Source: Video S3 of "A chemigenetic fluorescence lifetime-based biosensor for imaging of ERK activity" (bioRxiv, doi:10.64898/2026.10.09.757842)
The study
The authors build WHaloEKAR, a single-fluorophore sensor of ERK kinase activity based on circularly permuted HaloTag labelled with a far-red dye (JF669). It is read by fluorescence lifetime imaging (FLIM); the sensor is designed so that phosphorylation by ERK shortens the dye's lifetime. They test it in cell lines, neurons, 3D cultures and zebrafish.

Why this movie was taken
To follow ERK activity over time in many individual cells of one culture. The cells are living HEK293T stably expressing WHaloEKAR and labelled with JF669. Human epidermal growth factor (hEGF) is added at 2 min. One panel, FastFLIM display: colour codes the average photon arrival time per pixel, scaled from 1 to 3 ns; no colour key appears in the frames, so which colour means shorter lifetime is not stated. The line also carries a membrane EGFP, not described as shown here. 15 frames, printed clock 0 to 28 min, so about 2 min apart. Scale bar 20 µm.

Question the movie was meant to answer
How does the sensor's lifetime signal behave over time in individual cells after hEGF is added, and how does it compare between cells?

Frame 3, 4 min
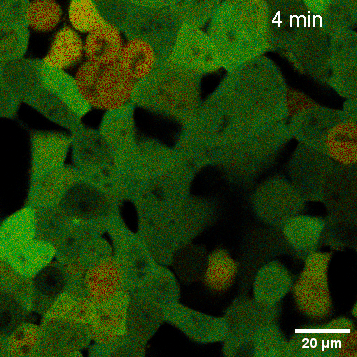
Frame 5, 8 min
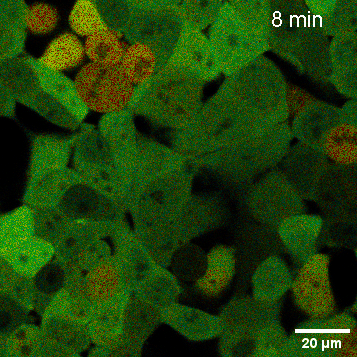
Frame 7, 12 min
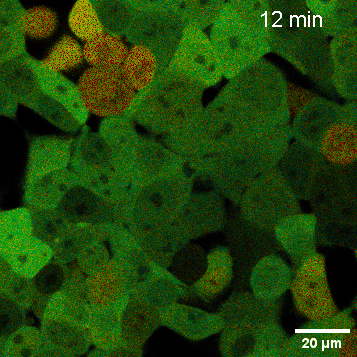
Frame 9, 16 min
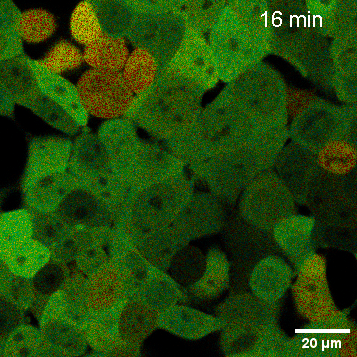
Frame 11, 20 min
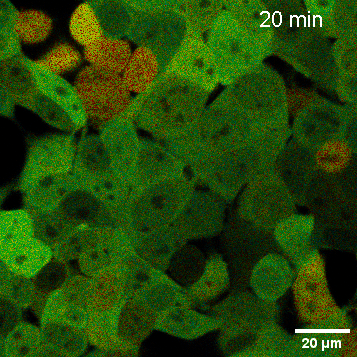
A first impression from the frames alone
The two small holdouts may be sisters that had just divided, so ERK silence may last well into early G1. Seen: the two cells touch and are similar in size. At 2-8 min each holds a sensor-poor body, which fades by about 10-16 min so the sensor fills the profile more evenly. At no point do they take on the responders' arrival times, up to 28 min. Their early look resembles the confirmed division's daughters at 24-28 min, in both cell size and dark body. Inference: the notes ascribed the fading to focus, but telophase chromatin decondensing and the sensor re-entering new nuclei would look the same. If so, these cells were leaving mitosis around the time hEGF arrived and stayed unresponsive for over 20 min beside responding cells. That would be a post-mitotic refractory period under saturating or near-saturating ligand, not only silence during mitosis. Known: daughters in zebrafish embryos regain ERK activity after a variable delay (PMC7615346, cited in the notes). No division of this pair was seen, and the focus jump after 0 min hides their earlier state.

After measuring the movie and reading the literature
Newly divided sister cells stay deaf to EGF
In one pair of sister cells that split apart just as the growth factor EGF was added, the nuclei re-formed within about 16-18 minutes, yet neither cell's ERK sensor showed a response by 28 minutes, although cells next to them responded within minutes.

The tests that would settle cause are missing: no EGF added after division, no phospho-ERK, no phorbol ester control, nothing after 28 min. What follows rests on one division, 2 of 2 sisters, in one movie.

The candidate said two small unresponsive cells might be sisters that had just divided, with no division seen. The division is on film. At 0 min the pair is one cell with two dark chromatin plates around continuous cytoplasm; at 2 min the halves are still joined; at 4-6 min a gap opens. hEGF therefore reached a cell in late anaphase or cytokinesis.

The dark bodies then fill with sensor, from about 190-200 px at 6 min to nearly nothing at 16-18 min, and nucleolus-like dots appear. Field focus improves meanwhile, so defocus is a poor explanation. The large neighbour, whose anaphase is filmed at 20-22 min, gives daughters with the same dark bodies.

Both sisters keep the pre-stimulus arrival time: 2.61 to 2.64 and 2.57 to 2.60 ns. Neighbours drop to 2.1-2.3 ns by 4 min. Repeated mixing shows that 20% of a normal response would have been detected; 10% is marginal. Values come from display colours but agree in size with the plotted lifetimes.

Evidence against a mitotic cause matters. One round cell with nucleolus-like dots and no plate is equally silent, and four other cells without mitotic figures respond weakly, three of these five beside the pair. On the other side, 2 of 2 cells in metaphase at stimulation are silent, one of them among responders elsewhere, and a round cell elsewhere responds fully. I put a mitotic cause at about 65%. "Well into early G1" is too strong: the film ends 10-12 min after nuclear refilling, ligand arrived during mitosis, and room temperature imaging is possible.

The paper calls the unresponsive cells dividing, credits Cdc2, and shows this cluster in Fig. S5h with flat curves in S5f. In the passages read it does not separate re-formed daughters from mitotic cells. Fig. 6c spheroids show no silent cell. EGF is known to fail to activate ERK in M phase (PMC8699227), and zebrafish daughters regain Erk after 5-45 min (PMC7615346); the silence here falls inside that range. What is left as new is one timed human example under an EGF step: a new case of a known kind. EGF at fixed times after anaphase, with a phorbol ester control, would test it.

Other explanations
1. Local or cell-specific low responsiveness unrelated to mitosis (about 22%). FOR: the 1 silent and 4 weak cells above, three of them next to the pair. AGAINST: flat cells abutting the pair respond, so ligand reached them; the right-edge metaphase cell is silent among responders; a round cell elsewhere responds fully. The silent round cell might itself have divided recently; unseen.
2. Failed sensor in these cells (about 8%). FOR: no positive control. AGAINST: same baseline as responders; clipping at 3 ns only 8-14% of pixels.
3. ERK active but sensor kept unphosphorylated after mitosis (about 5%): untestable without phospho-ERK.
4. Defocus, cells not sisters (<3%). AGAINST: focus improves while the bodies fade; separation is filmed.
5. Prometaphase cells (<2%). AGAINST: two facing plates, furrow, nuclear refilling.

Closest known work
Nearest, opened: PMC7615346, zebrafish modErk-KTR. Same: Erk is erased at mitosis and daughters (n = 110) reactivate after 5-45 min. Differs: steady endogenous Fgf in an embryo, reporter unreadable during mitosis; here an EGF step during anaphase in human cells. The silence here (about 26 min) lies inside its range.
PMC8699227 (opened; review). Same: EGF fails to activate Erk in M phase, with strong Ras activation in one study. Differs: M phase, not the time after exit, in the passages read.
PMC9167624 (opened; Drosophila). Same: reporter drops at cytokinesis in three dividing cells. Differs: no ligand step.
PMC6315415 (opened at search terms): mitotic EGFR endocytosis, including 293T; no ERK recovery timing found.
Dangi & Shapiro 2005, Wee 2015 and Pokrass 2020 were not opened.
Left as new: one timed human example in which EGF given at anaphase yields no sensor response by about 10-12 min after nuclear refilling.

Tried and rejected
Defocus as cause of fading: rejected. Stage drift: shifts <=0.4 px. Region placement: stable. Hidden response of 20% or more: excluded; about 10% not excluded. Nucleus versus cytoplasm lifetime in the sisters: no consistent difference. Roundness alone: rejected by a round full responder. Right-edge cell as a second post-mitotic case: plate visible to about 22-24 min, daughters not resolved. Large neighbour's 2 daughters: silent too (2.56-2.60 ns) but filmed only 6-8 min after anaphase, so they do not test the long delay. Lower-left slow responder (2.64 to 2.36 ns by 18 min): no mitotic figure seen, unusable as a recovering daughter.

